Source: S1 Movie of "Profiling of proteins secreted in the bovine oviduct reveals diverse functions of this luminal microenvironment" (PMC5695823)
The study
The authors use proteomics to identify secreted proteins in fluid aspirated from the oviducts of slaughtered Holstein cows, and in medium conditioned by cultured oviductal epithelial cells, with or without chemical stimulation.

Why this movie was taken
It documents the starting material for the cell cultures. Ampulla and isthmus were trimmed from oviducts transported on ice, and the mucosa with its epithelial layer was pressed out with atraumatic forceps into M199 medium with antibiotics. The text cites the movie at this step, before the aggregates are dispersed, centrifuged and plated. No secretion stimulant is mentioned at this step. The movie is a single greyscale panel, apparently transmitted light, with no fluorescent marker described. The large textured pieces are taken to be extruded epithelial layer, as the caption says; the small round bodies around them are not identified. No clock or scale bar is visible in the frames seen, and frame interval, playback speed and temperature during filming are not stated.

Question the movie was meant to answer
What does the freshly extruded oviduct lining look like, and what, if anything, moves in or around it?

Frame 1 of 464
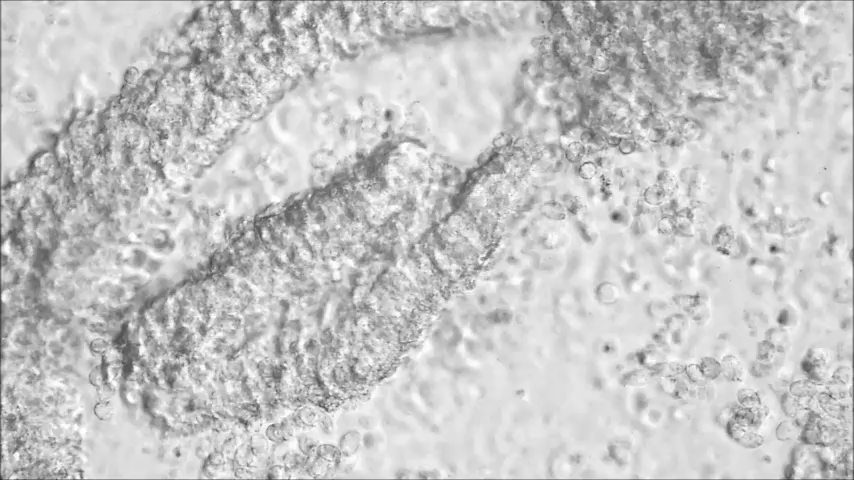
The oviduct lining is a single-layered epithelium, thrown into folds, in which ciliated and secretory cells sit side by side. In the living cow, secretory cells release proteins into the fluid that bathes gametes and the early embryo, while ciliary beating, together with muscle contraction, moves that fluid and its contents. Oestrogen and progesterone shift the balance between the two cell types over the cycle. The study asks which proteins these cells secrete; this movie examines the tissue before dispersal and plating, so any movement should reflect activity surviving slaughter, cold transport and squeezing.

At the start, the epithelium has come away largely as cohesive pieces rather than single cells, which suggests that its cell-cell junctions withstood the forceps. Long, thick strips with a cobbled, densely cellular texture probably retain the shape of mucosal folds, and the central piece is creased lengthwise. Its outer margin, facing the open medium, has a fine, rough fringe that could be a ciliated apical border, but individual cilia are not resolved and a still cannot show beating. Around the strips lie loose and clustered bodies, some clear and thin-rimmed, others oval or granular. They may be shed epithelial cells, blood cells or blebs from damaged cells; their shape alone does not settle this.

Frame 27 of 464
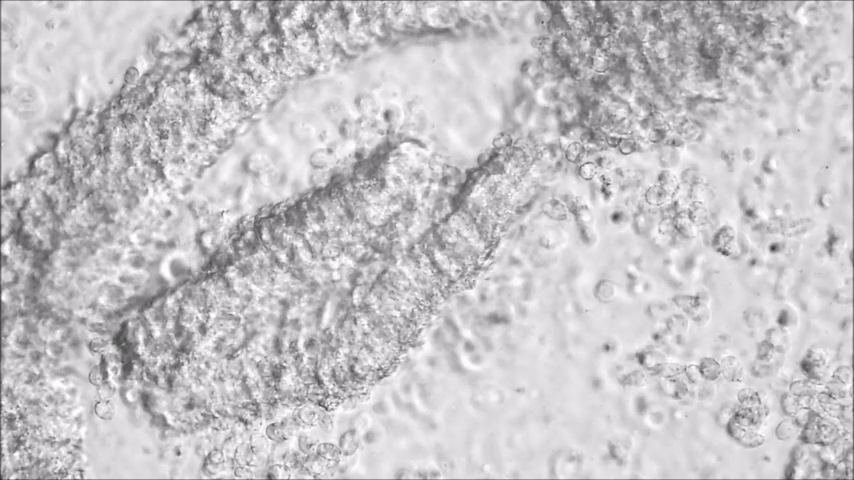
Cilia on the freshly extruded epithelium are still beating and stirring the medium around it. A thin fringe changes from frame to frame along both faces of the central piece and along the upper strip's cleft-facing border, about twice as strongly or more than at the strip's opposite edge. On the central piece's outer face the change repeats about every five frames, which fits ciliary strokes, although single cilia are not resolved. In bovine oviduct, beat frequency is measured from just such brightness changes (PMC7536416).

In the cleft, one rounded body barely moves at first, then travels to the central piece's margin. A second body beside it also shifts toward that margin, but less far and on a different path. They turn from dark to bright, so they are probably tumbling or changing depth. Off the outer face, a blurred body creeps along the margin too. The tissue and most loose bodies farther out stay nearly still, which argues against stage movement or a general current. Nothing shows the bodies propelling themselves.

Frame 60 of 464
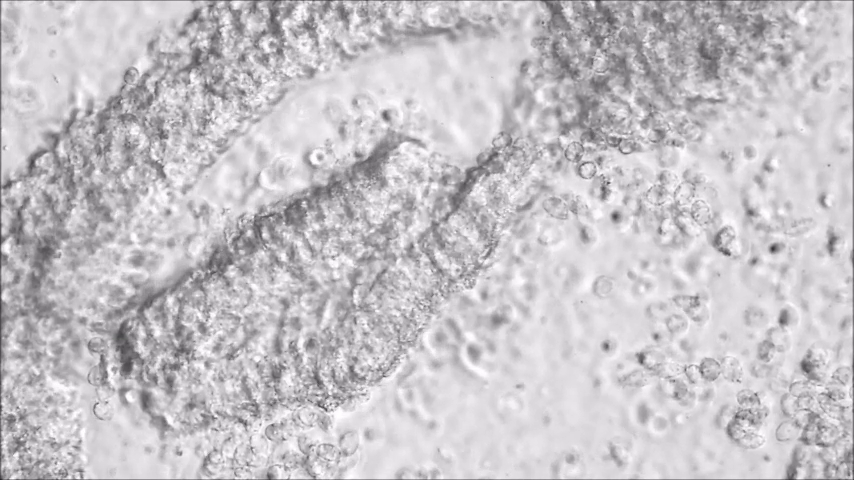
Beating cilia on the central piece now drive visible streams along both of its faces. On the cleft side, the smaller body runs lengthwise along the margin, away from the cleft's closed end. It nearly doubles its speed beside the epithelium, to about a third of its diameter per frame, then slows as it moves off into wider fluid, ending beside or over a body that was already sitting there. On the outer face, another body runs close to the margin at a similar speed, away from the blunt end. The fringe on both faces keeps flickering, and flow strongest against the tissue is what a carpet of beating cilia would produce. This directed transport weakens the case for settling or a leftover eddy.

The larger body behaves differently: it barely shifts beside the margin, then fades from view by about the midpoint, probably changing depth or slipping under the piece's edge. In midcleft, another blurred body sharpens without travelling far, suggesting some vertical movement. The strips stay put, so the transport is local.

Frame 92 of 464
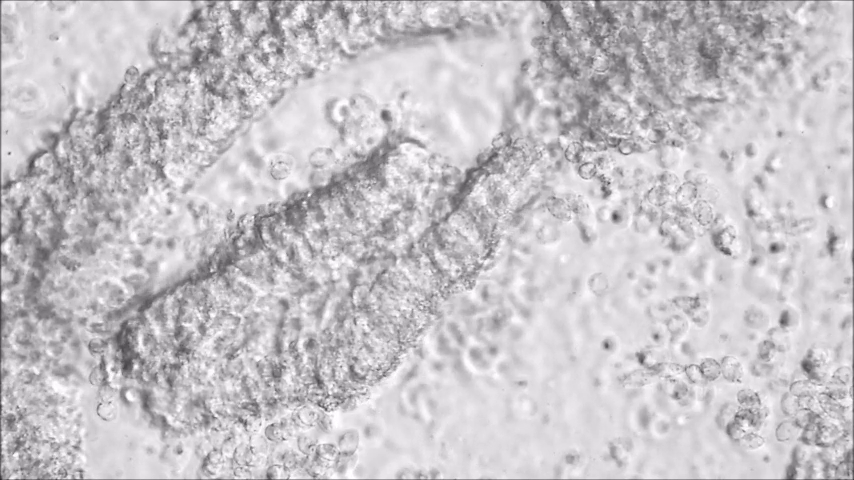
The fluid in the cleft is probably recirculating rather than simply flowing out. Cilia that push medium along the central piece, away from the closed end, must draw an equal volume back, so a return flow farther from that surface is expected. One bright-rimmed body, probably the smaller one followed earlier, first continues along the margin. It then slows, swings across the cleft away from the epithelium and begins to turn back, ending beside the loose cluster near the central piece's tip. A second body stays where the two had overlapped, so that meeting was a crossing or brief contact rather than lasting attachment.

In midcleft, the blurred body sharpens into a granular, cell-like form but hardly travels, as might happen near the slow centre of a circulation. The tissue stays put while the fringe on both sides of the cleft goes on flickering. Curved, continuing transport beside a beating border argues further against settling, and makes an eddy left from handling less likely.

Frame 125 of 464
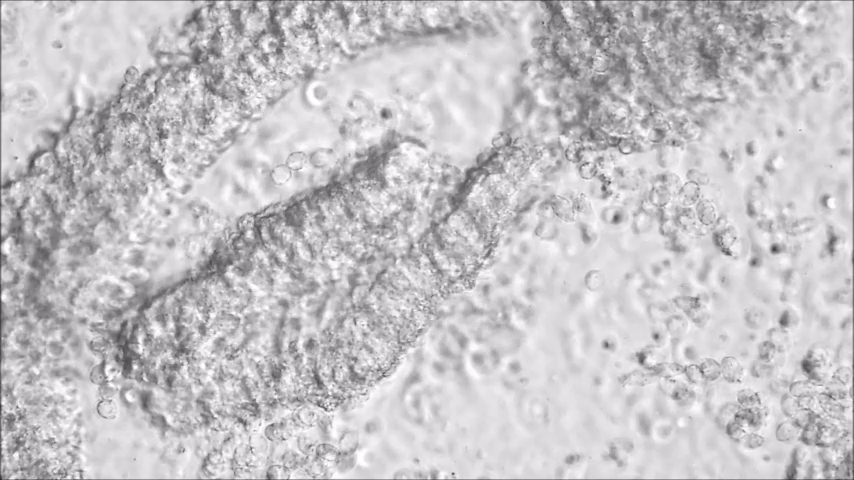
Fluid in the cleft is still circulating, and a return leg is now visible. The bright-rimmed body leaves the loose cluster and drifts steadily, fairly slowly, toward the upper strip and partly back toward the closed end. This is opposite to its earlier run along the central piece, as expected if surface flow there draws fluid back along the far side.

The granular form in midcleft, which I described as one body, is probably two overlapping bodies. The lower one swings out and up around its partner until two clear, thin-rimmed bodies sit side by side, close to a third. They turn in the same sense as the larger circulation while barely travelling, which fits a position near its slow centre. They may be loosely stuck together or simply neighbours.

The motor is probably ciliary on both sides. One patch of the central piece's cleft-facing border flickers about once every three frames, and the upper strip's facing border flickers too, so the strip may help carry the return leg. An unsynchronised camera could hide faster strokes, so the true rate is unknown.

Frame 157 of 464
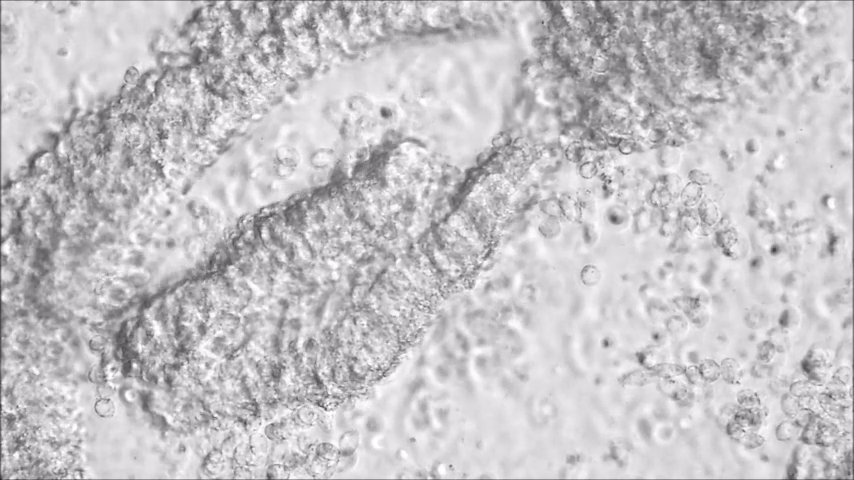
Circulation in the cleft persists but is now seen mainly as slow turning and a weak return flow. The bright-rimmed body hardly moves at first, then drifts toward the upper strip and slightly back toward the closed end before fading against the strip's margin. This continues the return leg. It is not swept quickly along that surface, although the border there keeps flickering, so it may lie above or below the fastest layer. Focus shifts across much of the field, so the fading need not mean that it sank or attached.

The two clear bodies in midcleft turn as a pair: the one nearer the closed end swings beneath its partner, toward the central piece, and then they overlap. They stay together while a third neighbour barely moves. That favours loose adhesion and gentle shear tumbling them in the inferred direction of circulation, probably also tipping them out of plane. The central piece's cleft-facing border keeps its rhythm of about one flicker every three frames, so slow motion here need not mean a dying eddy.

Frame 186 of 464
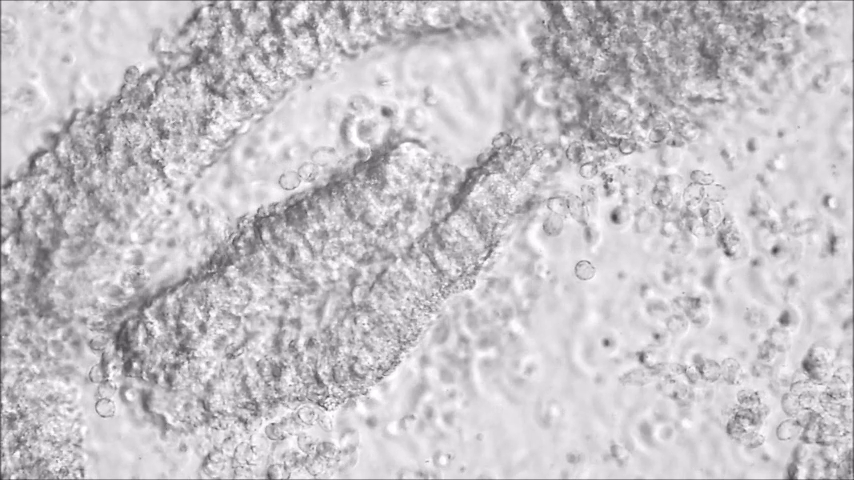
Shear in the cleft is still turning the midcleft pair, and it shows no sign of dying away. The body beneath swings outward, away from the closed end, while its partner drops toward the central piece, until both lie roughly parallel to that margin and close to their third neighbour. This is the same sense of rotation as before, and it becomes somewhat quicker as the pair drifts toward the epithelium, where ciliary flow should have its steepest gradient. Tilting out of plane could account for some of that apparent change. Sustained turning beside a border that is still flickering weakens the case for a fading handling eddy and supports loose adhesion. The drift means the pair is not simply held at a still centre, as I had suggested.

Near the central piece's tip, a large bright-rimmed body appears early at the margin, then moves out to the loose cluster. It may be the larger body that faded earlier, but its identity is uncertain. Outside the cleft, one isolated round body creeps slightly toward the tissue, possibly in weaker flow there.

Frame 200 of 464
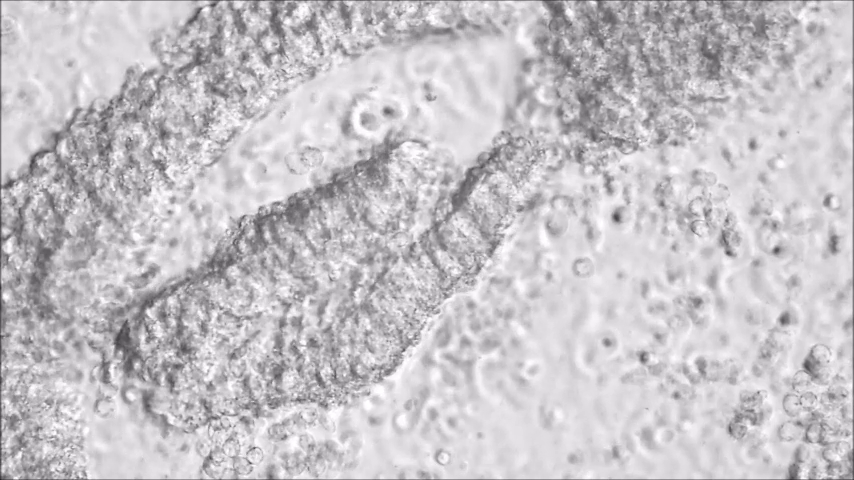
Flow in the cleft is probably now lifting the midcleft pair off the epithelium rather than carrying it farther along the surface. The two bodies first shift slightly away from the closed end, then move outward from the central piece by about one body diameter. That turn resembles the smaller body's earlier path and fits cilia-driven surface flow curling into its return leg. The return leg itself shows beside the upper strip, where a tiny dark particle runs toward the closed end by nearly two pair-member diameters. Such quick movement next to a flickering border suggests that the strip's own cilia push medium that way.

The large body in the loose cluster drifts outward more slowly. The pair stays together and overlaps more, which supports loose adhesion. The body nearer the closed end moves farther, so the pair's axis turns slightly against its earlier sense, which tilting out of plane, with focus also changing, could produce. The third neighbour fades, perhaps only from focus. The tissue stays put.

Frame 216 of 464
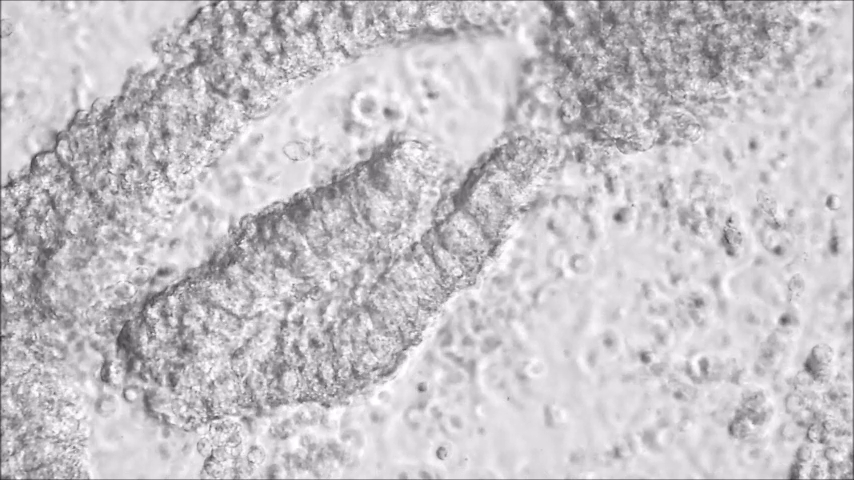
The midcleft pair has entered the return leg of the circulation, as predicted if cilia on the central piece push medium outward along its surface and it comes back along the far side. The two bodies drift slowly and fairly evenly toward the upper strip and slightly back toward the closed end, along much the same route the bright-rimmed body took earlier. They stay overlapped, so loose adhesion still fits, and their axis barely turns, as expected where shear is weak. The large body in the loose cluster drifts outward in near parallel.

Closer to the upper strip, the same small dark particle keeps moving toward the closed end about three times as fast as the pair. Flow is therefore quicker near that border, which is also flickering, so the strip's own cilia probably drive the return leg rather than merely receiving it, though differences in depth could exaggerate the contrast.

The tissue stays put. A shift of focus sharpens the outer fringe of the central piece and explains much of the change elsewhere.

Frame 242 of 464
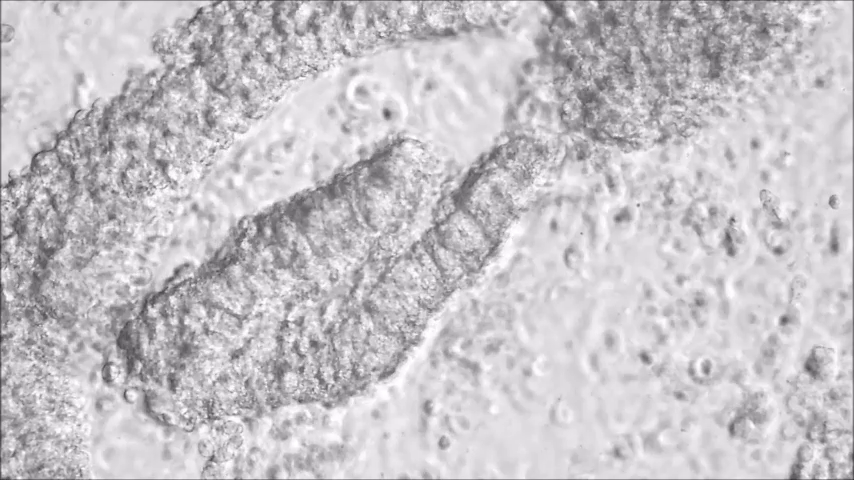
Opposing flows now run on the two sides of the cleft at once, which is strong support for a continuing circulation. Beside the central piece near the closed end, a dark, elongated body creeps along the margin away from that end until it lies against the epithelium. Meanwhile the midcleft pair, farther out, drifts slowly the other way, first slightly toward the upper strip and then mostly toward the closed end, while fading. Cilia beating on both facing surfaces, one pushing outward and the other inward, would explain both.

The large bright-rimmed body keeps drifting toward the upper strip, but its dark neighbour barely shifts and the gap between them widens. At least these two members of the loose cluster are therefore not firmly joined. Because focus changes across the field, the pair's fading says nothing sure about sinking or separation. In this focus the central piece's outer border shows a fine, ragged fringe that changes shape from one frame to the next, as a beating ciliated border seen from the side would. The tissue stays put.

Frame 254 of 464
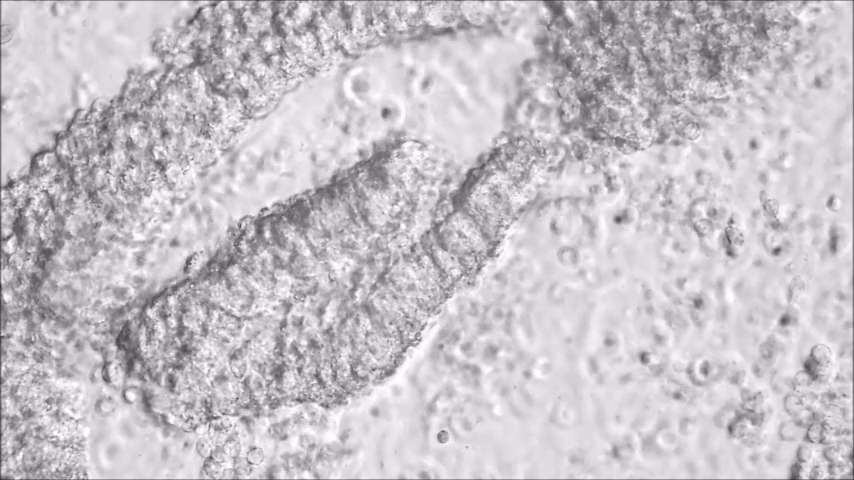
Ciliary flow along the central piece begins to peel a cell-like body off its surface. The dark elongated body beside the margin holds its place at first. Over the last few frames it shortens, its end nearer the closed end comes away, and it stands up as a granular, rounded form slightly farther from the closed end. The change is progressive from frame to frame, so it is probably a loosely held cell lifting into the stream, although focus also shifts and alters its texture.

Elsewhere circulation seems slow over this short interval. The large bright-rimmed body drifts slightly farther toward the upper strip while its dark neighbour stays almost still, which adds to the evidence that they are not joined. The epithelial pieces keep their shape and position.

The focus shift reveals small rounded bulges along the central piece's cleft-facing margin. In oviduct epithelium, secretory cells often protrude between ciliated neighbours, so these could be their domed tips, but blebs from squeezed cells or adhering debris would look similar. The fringe between and over them still flickers.

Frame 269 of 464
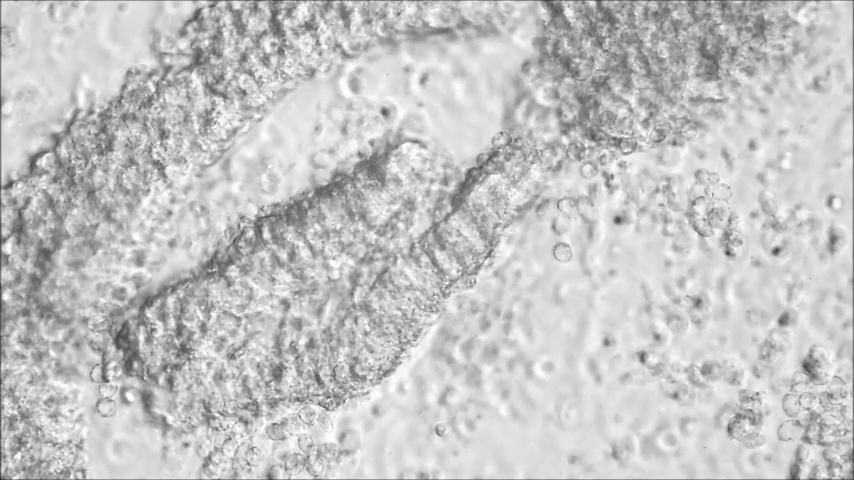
Surface flow along the central piece is as strong as at the start: the dark, granular body that has just lifted off is swept along the margin, away from the cleft's closed end. Early in the interval it covers nearly six pixels a frame, much like the fastest part of the first body's run. It keeps a small gap from the epithelium, then blurs and is lost where the margin bulges. A handling eddy should have weakened by now, so undiminished transport beside a border that still flickers favours cilia as the motor. Where the body went after the bulge cannot be told, because focus shifts.

Farther out the medium is much slower. A blurred body appears in midcleft, possibly one of the earlier pair, and barely drifts, while the large bright-rimmed body creeps and its dark neighbour stays put. Fast at the tissue and slow away from it fits ciliary drive.

Outside the cleft, the new focus reveals many clear, round, thin-rimmed bodies, single and clustered, mostly without obvious travel. They are probably detached cells, either rounded epithelial cells or blood cells.

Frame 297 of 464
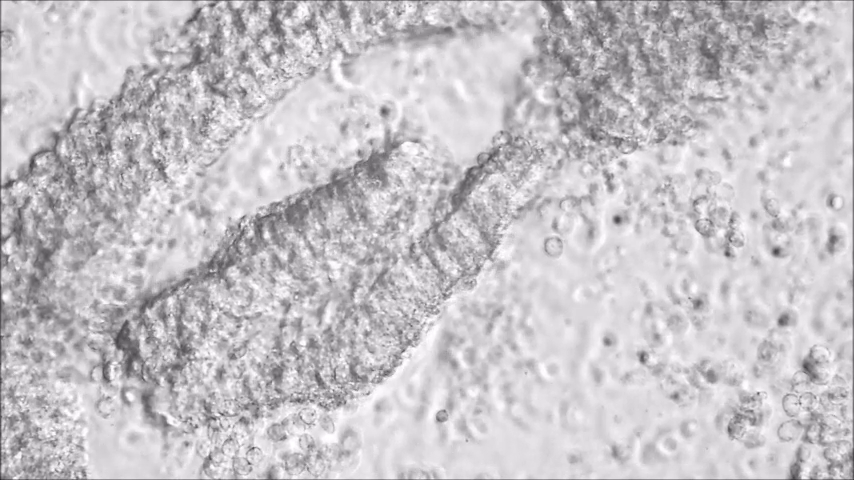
Material in the cleft repeats the turn seen earlier, which makes a standing, cilia-driven circulation more likely. A granular clump, probably the blurred midcleft body and possibly the earlier pair, first moves away from the closed end and slightly in toward the central piece. It then slows along that axis and swings outward by about one cell diameter. Its outline changes from broad to tilted and two-lobed, as expected if joined cells tumble in shear. The large bright-rimmed body meanwhile continues its return leg, up to the upper strip's margin and slightly back toward the closed end.

Outside the cleft, two isolated bodies creep steadily while several neighbours stay put. The clear one, near the dense tissue, moves straight in toward the central piece's outer margin. The small dark one, farther back along that face, moves obliquely, along the margin as well as toward it. Medium drawn in and then pushed along by the cilia of that face, whose border still flickers, would do this. The tissue pieces hold their places.

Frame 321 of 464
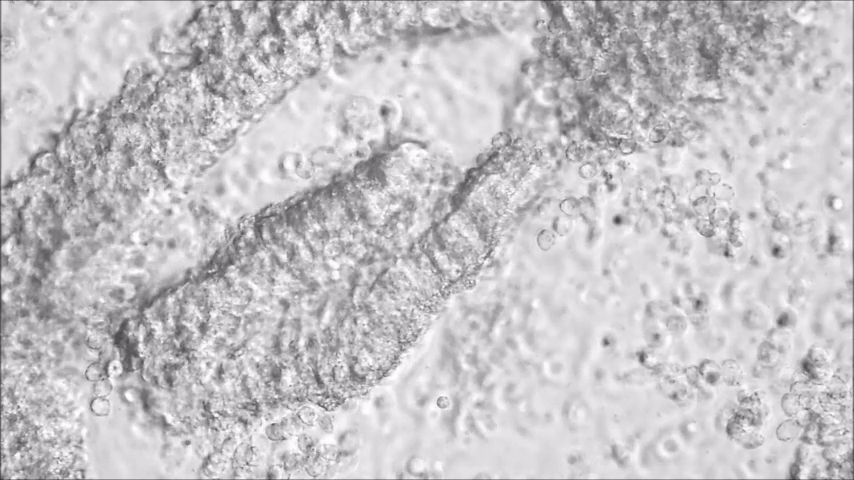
Circulation in the cleft continues, though little travels far. The midcleft clump stays near one spot but resolves, as focus shifts late, into two touching, thin-rimmed round bodies with a third close by, matching the earlier pair and its neighbour. Their axis turns gradually in the same sense as before, the body nearer the central piece moving away from the closed end and outward. Shear is therefore still acting on them, and out-of-focus material in midcleft still drifts toward the closed end. This supports loose adhesion of the pair near a slow centre of flow. Dark specks near the closed end hold still, so flow is weak there or they are stuck to tissue. The large bright-rimmed body stays beside the upper strip until it blurs, so it is not visibly swept along that surface.

Off the central piece's outer face, the clear isolated body and the small dark one keep creeping at a steady pace, each by less than about one clear-body diameter, while a dark speck and clusters nearby stay put. Inflow to ciliated tissue would do this; weak convection would more likely carry the neighbours along.

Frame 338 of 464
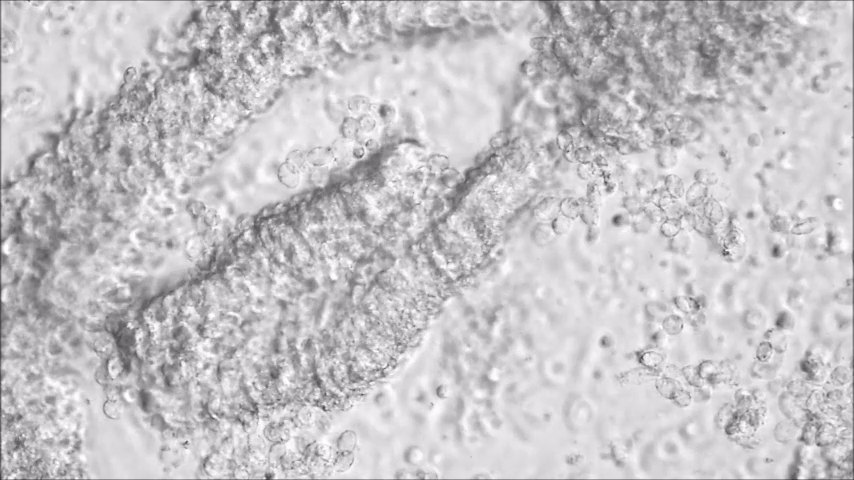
Shear from the cilia-driven circulation turns the midcleft pair clearly. The member farther from the closed end rises past its partner until their axis has swung through well over an eighth of a turn, with almost no net travel. The swing is continuous from frame to frame, so it is real tumbling in the same sense as before, although a late focus shift changes which body looks sharp.

Inflow toward the central piece shows at a second place. A round body near its blunt end, by the cleft's closed end, drifts steadily toward the tissue by about half its diameter. Off the outer face, the clear isolated body creeps inward until it blurs beside other rounded bodies there. Steady movement toward the same piece from two directions fits medium being drawn in by its beating borders.

The late focus also shows that the loose cluster at the central piece's tip holds several smooth, thin-rimmed round or oval bodies, so it had more members than I described. Similar bodies lie outside. They could be shed epithelial cells, blood cells or detached blebs. The large pieces remain intact.

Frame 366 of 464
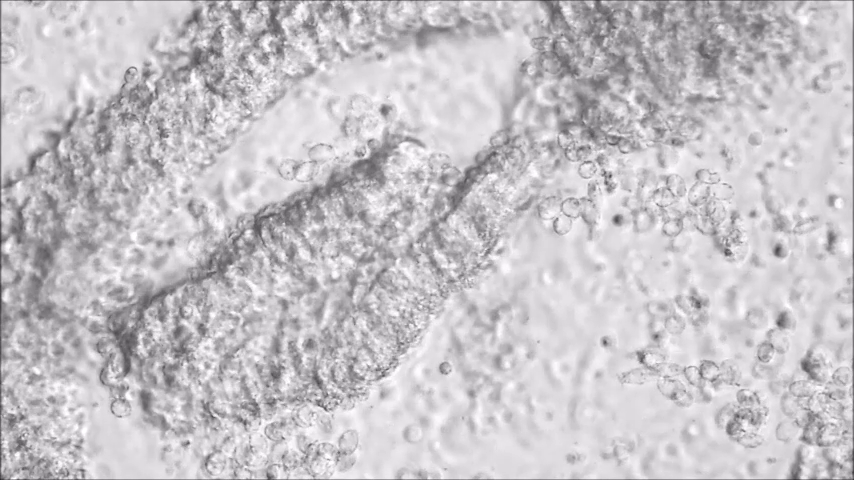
The midcleft pair makes nearly a further half turn, so the cleft is still circulating. Its axis swings past upright relative to the upper strip and on until the two touching bodies lie side by side along the cleft, in the same sense as before and without net travel. That is continuous tumbling in shear, with tipping out of plane and focus adding to the change of outline. Two rounded bodies and a paler third beside the central piece toward its closed end do not travel, nor does a dark speck nearby. Material ran along this margin earlier, so these are probably adherent, above the flow, or beside cells whose cilia are weak.

Off the outer face, a clear round body that has come up from farther along the margin and a small dark one move nearly in parallel, each by slightly more than one clear-body diameter, while a dark speck and clusters farther out hold their places. Their paths run along the face, away from the blunt end, as much as toward it, which fits both pumping and inflow at a flickering border. The round body near the blunt end also drifts closer, by about half its diameter.

